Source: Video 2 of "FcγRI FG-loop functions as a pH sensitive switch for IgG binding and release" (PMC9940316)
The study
The authors examine how the human high-affinity IgG receptor FcγRI binds IgG, using crystal structures, binding measurements at different pH, and live imaging of human monocyte-derived macrophages given a model immune complex of bovine serum albumin (BSA) and rabbit anti-BSA IgG.

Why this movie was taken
It is the control without anti-BSA antibody, to compare with cells given the full complex. Upper left: FcγRI stained with an Alexa488 anti-CD64 antibody (cyan). Upper right: BSA labelled with pHrodo (yellow), a dye that becomes brighter as pH falls. Lower right: merge of the two. The lower left panel is not described for this movie; in the companion movie it holds Alexa633 anti-BSA (magenta), which was left out here. Confocal imaging at 37°C; the methods give one image every 20 s for 1 h. No clock or scale bar is visible in the frames checked.

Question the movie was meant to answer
Without anti-BSA antibody, where are the FcγRI and BSA signals in the cell, and do they change over time?

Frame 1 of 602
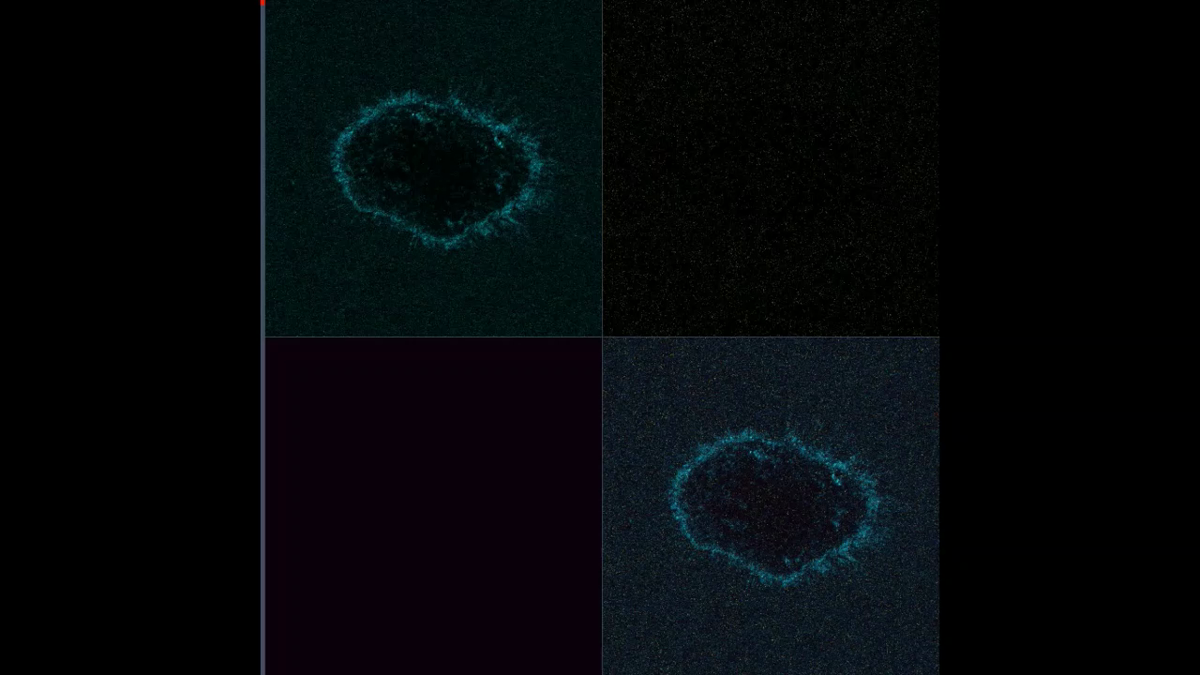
This is a single human macrophage carrying FcγRI (CD64), which pairs with the ITAM-bearing FcR γ-chain and, from other work, binds even single IgG molecules with an affinity near 10 nM (PMC10513344). When a multivalent immune complex clusters these receptors, kinase signalling drives uptake into endosomes that acidify on the way to lysosomes. BSA has no Fc region, so without anti-BSA IgG it should have no handle on the receptor and could enter only by routes such as fluid-phase uptake. The experiment asks whether receptor and BSA stay apart under those conditions, with pHrodo brightening if BSA reaches acidic compartments.

At the start, the macrophage holds most of its labelled FcγRI at the plasma membrane. Anti-CD64 outlines a continuous but uneven rim, with fine fringes that are probably receptor-bearing membrane ruffles, filopodia or retraction fibres. A few anti-CD64 patches lie inside the rim; because antibody does not cross an intact membrane, they are probably receptor already internalised by basal turnover or by the antibody itself, although infolded membrane would look similar. The central cytoplasm is darker than the medium, which suggests that free antibody remains outside and could keep labelling receptor.

The macrophage also excludes BSA: in the pHrodo channel its body is a faint shadow against slightly brighter medium, probably dim neutral BSA outside. It therefore starts with no detectable acidified store, and the receptor rim does not show in this channel, so surface FcγRI holds no visible BSA.

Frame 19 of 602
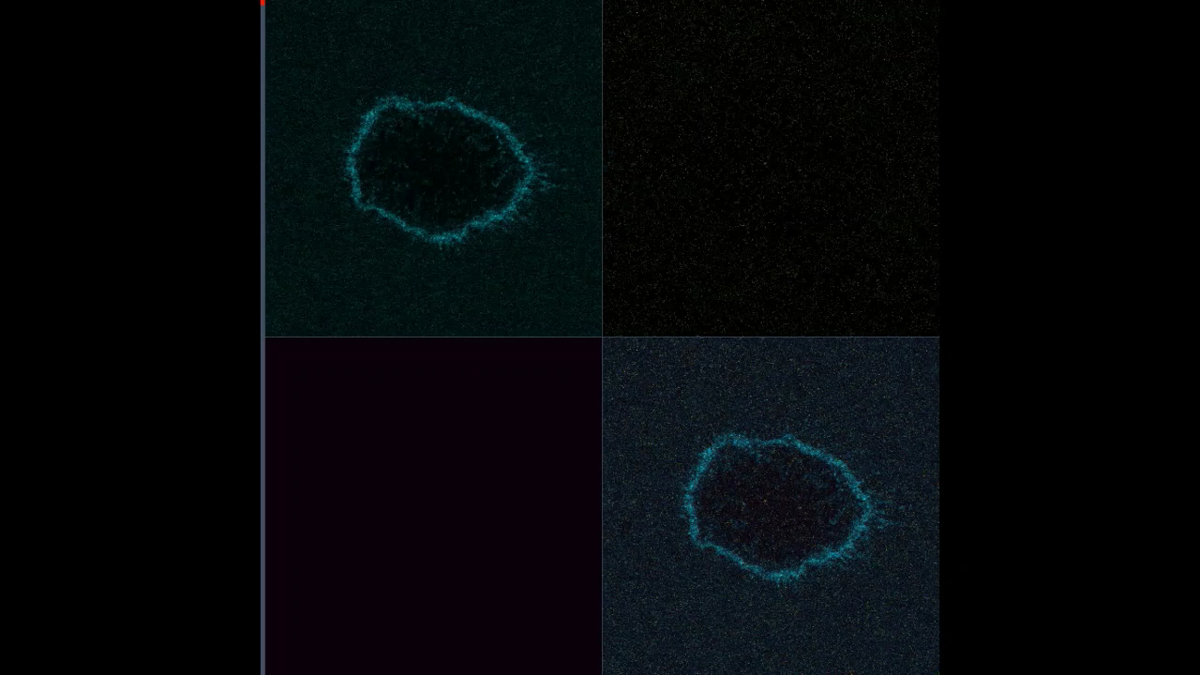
The macrophage's FcγRI-bearing edge draws inward and smooths out, so the outline becomes slightly smaller and the rim narrower. The side opposite the fringed end pulls in most, by about a tenth, and a shallow indentation forms along one flank. Actomyosin-driven retraction of thin peripheral membrane could do this. At the fringed end, fine labelled strands persist beyond the edge, as expected of retraction fibres, although filopodia are not excluded.

The anti-CD64 patches inside the rim fade gradually rather than building up, which weakens the earlier reading of them as internalised receptor: many may have been folds of surface membrane passing through the optical section. A small focus drift to a higher plane could also shrink the outline and remove them, so retraction is not certain.

FcγRI stays mainly at the surface, with no sign of clustering into large endosomes. The pHrodo shadow of the cell already begins to fill in at its centre, although the cell as a whole remains darker than the medium and no vesicle can be picked out. This may be the first BSA reaching acidic compartments, but a slow rise in cell autofluorescence would look the same.

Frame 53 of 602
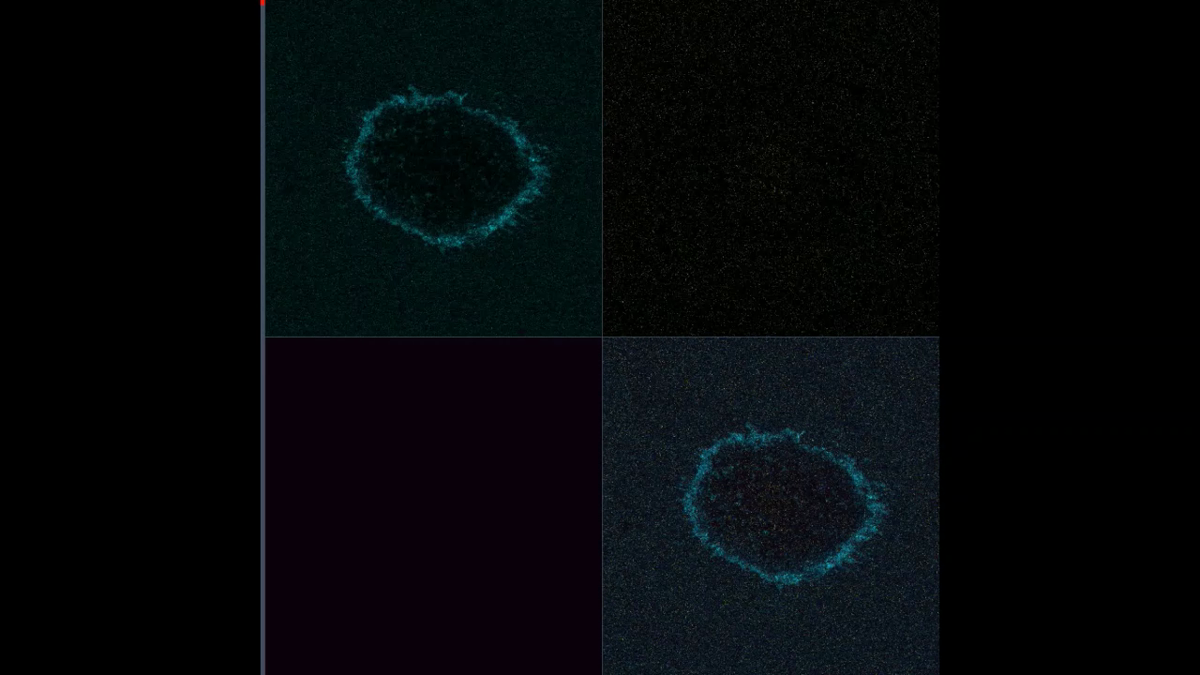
The macrophage reverses its earlier retraction. The indented flank fills out first, and then the receptor-bearing edge becomes rounder and more ruffled, with short projections appearing on the side that had smoothed and more fringe at the pointed end. This is probably actin-driven ruffling and filopodial extension, a constitutive activity of macrophages that needs no immune complex. The earlier withdrawal therefore looks like part of ongoing edge remodelling rather than sustained contraction, although a small focus shift could contribute.

FcγRI remains concentrated at the surface. Faint, small anti-CD64 spots are scattered inside the rim, and they could be a few endosomes or membrane folds; they do not merge into large compartments.

The pHrodo-BSA haze over the cell centre grows steadily through the interval. The cell changes from a shadow to slightly brighter than the medium by about frame 46, which means signal is being gained inside it. Early fluid-phase BSA reaching acidic vesicles would do this; constant autofluorescence would not, though a rising one could. The haze does not match the FcγRI rim, so there is no sign of receptor-linked BSA uptake.

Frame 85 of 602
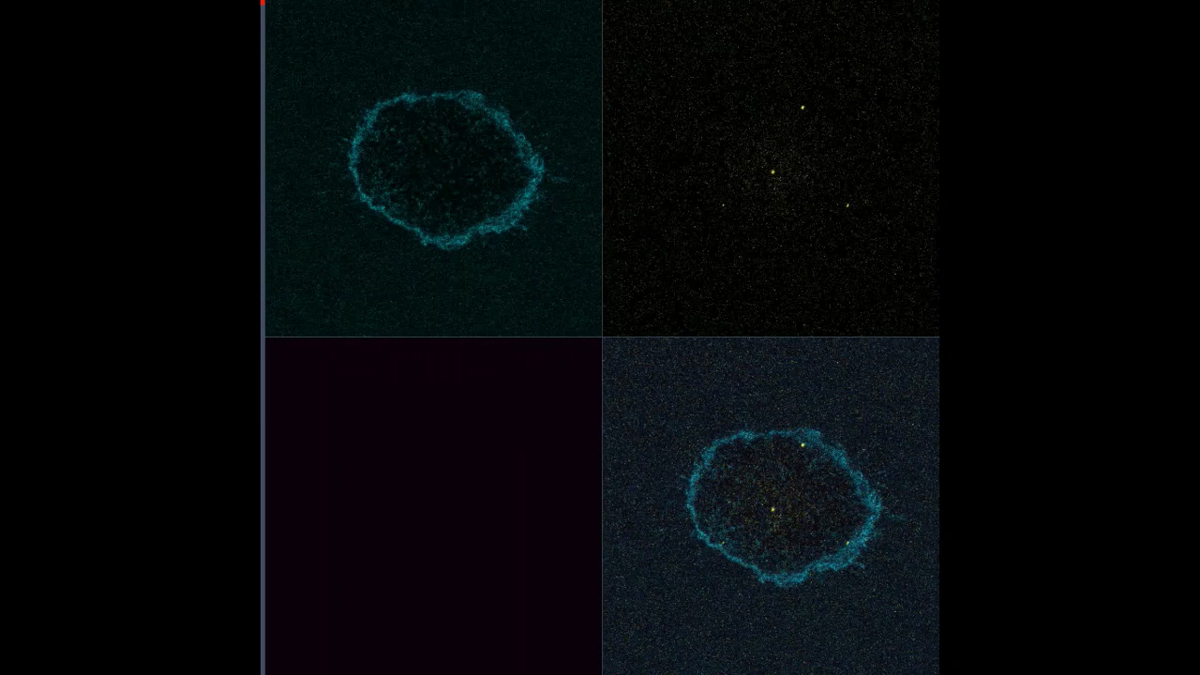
The macrophage now seems to be loading BSA into acidic vesicles without any IgG. A few small pHrodo-BSA puncta appear one after another within the cell outline, some deep in the cytoplasm and others just inside the receptor-bearing edge. Macropinocytosis, which unstimulated human monocyte-derived macrophages carry out constitutively (PMC4823870), or scavenger-receptor uptake, followed by V-ATPase acidification, is the likely route; aggregated BSA stuck to the cell could explain the peripheral spots. A close central pair becomes a single spot, through fusion or one vesicle leaving the optical section. The central haze keeps strengthening, making real signal more likely, though rising autofluorescence remains possible.

The cell interior also gains fine anti-CD64 speckle over much of the cytoplasm, brightening close to the level of the medium. The outline is nearly unchanged and the rim stays bright, so this is probably not simple shrinkage; basal or antibody-driven internalisation of FcγRI would explain it, but a section nearer the ruffled lower or upper membrane would too. The bright BSA puncta carry no matching anti-CD64 accumulation; those beside the rim are near receptor, which is not evidence of binding. The edge keeps remodelling: broad ruffle-like folds and a brief notch beside the pointed end replace some of the fine fringe. Such folding could feed fluid uptake, but no cup is seen closing.

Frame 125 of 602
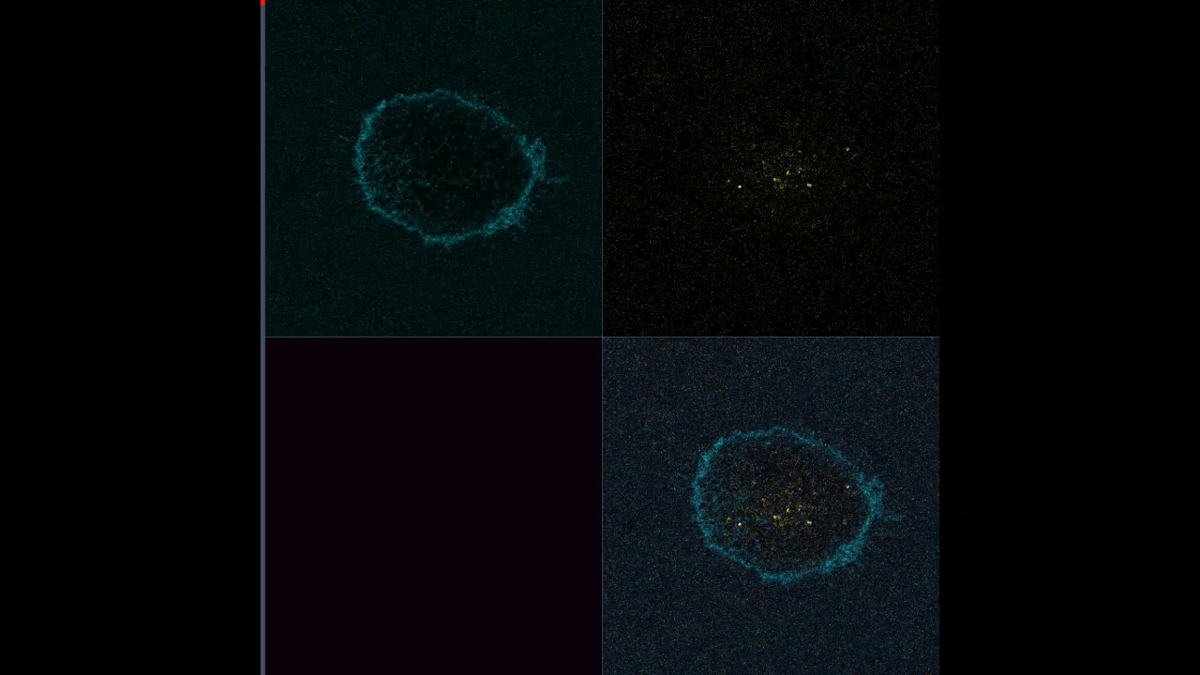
The macrophage is now building up a central population of acidic, BSA-bearing vesicles, still without any IgG. The earlier pHrodo-BSA spots first fade or leave the optical section, so they were not a stable store. New puncta then appear and multiply, until several bright ones cluster around the cell centre with a few nearer the edge. The haze there strengthens too, which makes autofluorescence alone a poorer explanation. In other cells, dynein carries maturing endosomes toward the microtubule-organising centre as V-ATPases acidify them; that would fit this clustering, but no single vesicle can be followed inward. Fluid-phase or scavenger-receptor uptake remains the likely entry route.

FcγRI stays mainly at the surface. Fine anti-CD64 speckle persists inside, mostly on the side away from the pointed end, and does not gather at the BSA cluster. The receptor rim becomes thinner and dimmer, through ruffle loss, bleaching or focus drift; modest internalisation is also possible. The pointed end keeps remodelling, with a fresh bulge and a persistent thin process.

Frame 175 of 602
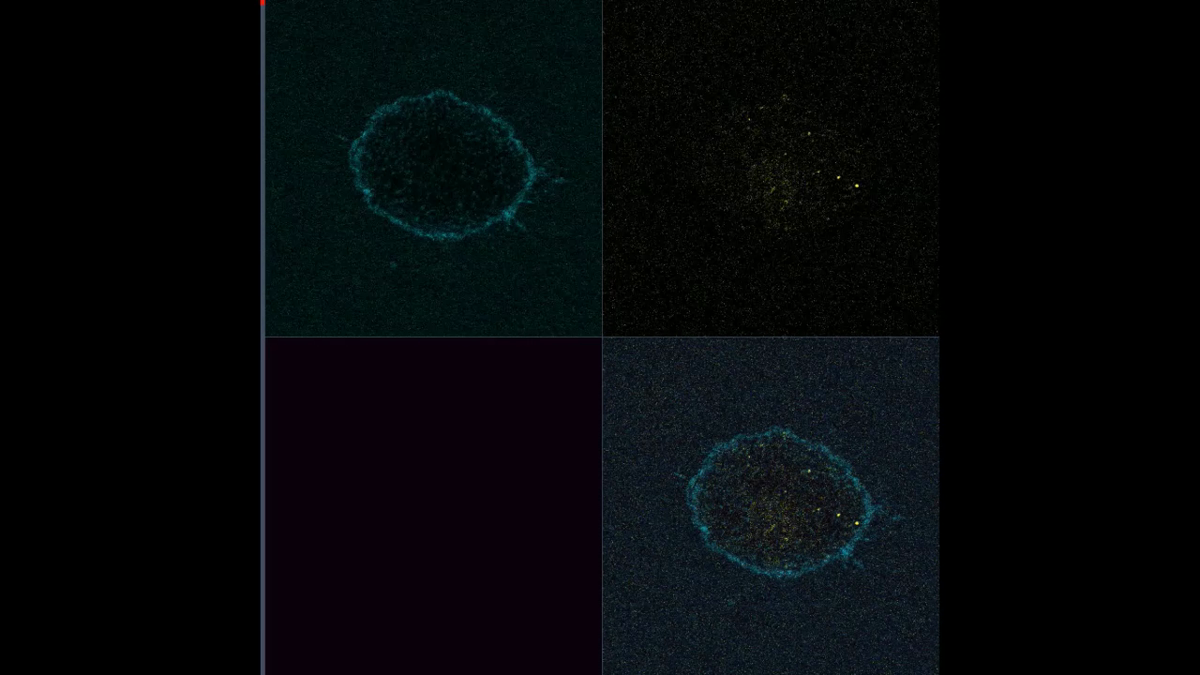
The macrophage does not keep the central cluster of BSA-bearing vesicles, yet it does not lose its pHrodo signal either. The cluster disperses early, and single puncta then appear in turn at the cell centre, just inside the rim and finally near the pointed end, where two bright ones lie at the close. The bright vesicles look like a small, mobile population passing through a thin optical section, probably carried both ways along microtubules, though no single one can be tracked. The diffuse haze holds its level at the centre and rises toward the periphery, so acidic vesicles below resolution are probably spreading outward or loading there; the net gain is much slower than before.

The FcγRI rim dims all round the cell, losing about a quarter of its signal while the outline shrinks only slightly. The interior anti-CD64 speckle does not rise to match, so transfer to visible endosomes is not shown; flattening of ruffles, bleaching of bound antibody and focus change remain possible. FcγRI does not gather with the BSA puncta; the one nearest the rim is adjacent at most. The pointed end loses its bulge and thick ruffled margin and draws in slightly, leaving thin receptor-bearing strands beyond the edge, which suggests local retraction with retraction fibres.

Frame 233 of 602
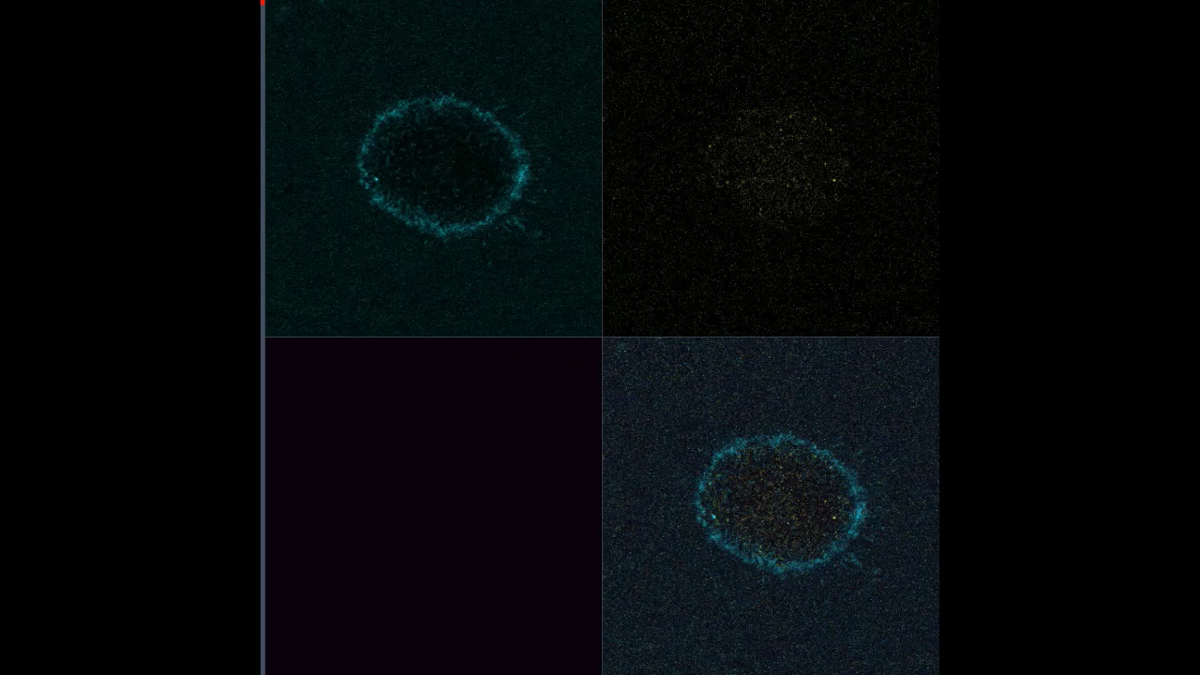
The macrophage draws its margin in and thickens its FcγRI-bearing edge, so the outline shrinks by about 15% while the anti-CD64 rim becomes broader, brighter and patchier. Retraction that gathers surface membrane into folds would explain this; a slightly higher optical section cutting sloping membrane would look similar. Because the rim regains signal, bleaching or net receptor loss now looks less likely as the main cause of its earlier dimming. Thin receptor-bearing strands still extend from the pointed end.

A compact, bright anti-CD64 spot appears just inside the opposite edge midway through and persists. It is probably a small endosome or local membrane cluster, perhaps from basal or antibody-driven receptor turnover. It has no clear pHrodo-BSA partner, so it gives no evidence of co-uptake.

BSA-bearing vesicles remain sparse and changeable: bright ones lie along the rim beside the pointed end, others appear centrally, and several dimmer ones remain at the close. The pHrodo haze becomes more even, rising only slightly and mainly toward the periphery. Because the outline shrinks, the total signal in the section hardly changes, so this interval shows retention and redistribution of acidic BSA rather than clear new loading.

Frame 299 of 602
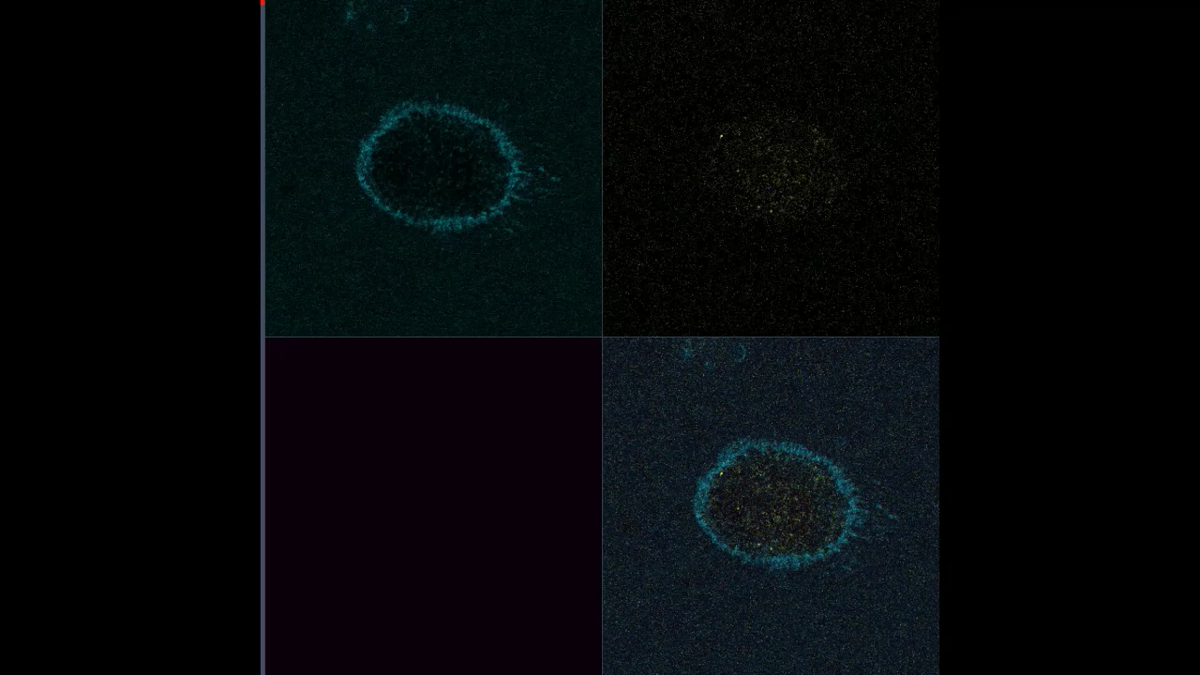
The macrophage keeps remodelling its FcγRI-bearing margin without IgG. One flank pushes out a blunt bulge that later subsides, while the side opposite the pointed end thickens and stays thick. Late in the interval the whole cell contracts, its outline shrinking by more than a tenth and flattening, as the anti-CD64 rim becomes broad and finely fringed nearly all round. Actin-driven protrusion followed by actomyosin contraction that gathers membrane into folds would explain this, although focus drift could add to the shrinkage. The receptor-bearing strands at the pointed end become longer and more beaded as the margin draws in, and several keep their places, which favours anchored retraction fibres over new filopodia.

Anti-CD64-positive lobes and a curved fold appear and vanish beyond the cell, probably ruffles of a neighbouring macrophage.

The compact anti-CD64 spot noted earlier fades quickly, so it was not a lasting receptor store. BSA-bearing vesicles remain few and short-lived, appearing centrally and then beside the rim. One briefly overlaps the ruffled receptor edge and another ends just inside it, but without local FcγRI enrichment this proximity does not show co-uptake. The pHrodo haze rises a little as bright vesicles become fewer, so more of the signal is now diffuse or below resolution.

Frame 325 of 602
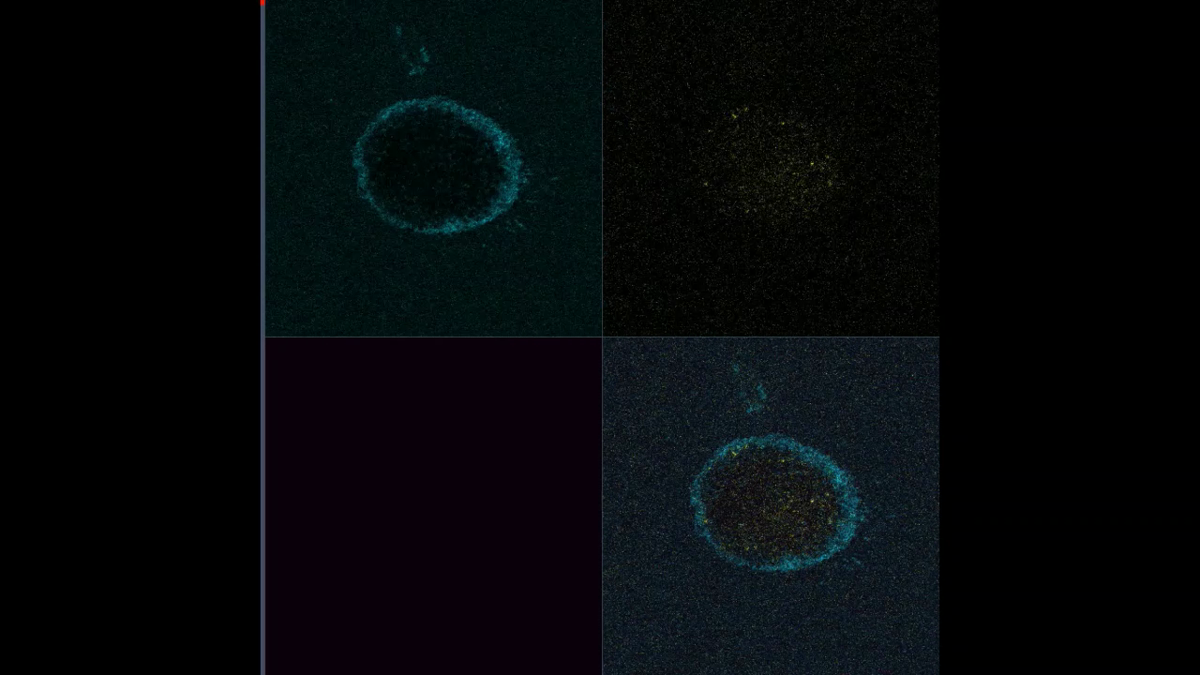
The macrophage contracts briefly to its smallest outline so far, then re-expands by about a fifth within some 20 frames, near two minutes. At the tightest point the FcγRI rim is thick and fringed around most of the cell; on re-spreading, the side opposite the pointed end and the adjoining flanks thin, while the rim around the pointed end stays broad. A shallow dent beside that end fills in, leaving a rounder cell. Membrane gathered into folds during contraction and smoothed out again as the margin spreads would explain this, with actin ruffles kept at the pointed end; the unevenness argues against a uniform focus change, though tilt or sloping membrane could contribute. The rim's strong recovery also argues against bleaching as the main cause of earlier dimming. The strands beyond the pointed end become shorter and sparser, probably because the advancing margin covers them.

The receptor-positive patches outside the cell change shape repeatedly and end up closer to it, consistent with a neighbour's exploratory ruffles; no contact is visible.

BSA-bearing vesicles briefly brighten near the centre, then finally appear as a small group just inside the rim on one flank, with others toward the pointed end. Inward transport alone would not predict this scatter. The group touches the inner receptor edge, but FcγRI is not enriched there, so co-uptake remains unsupported. The haze shows little further rise.

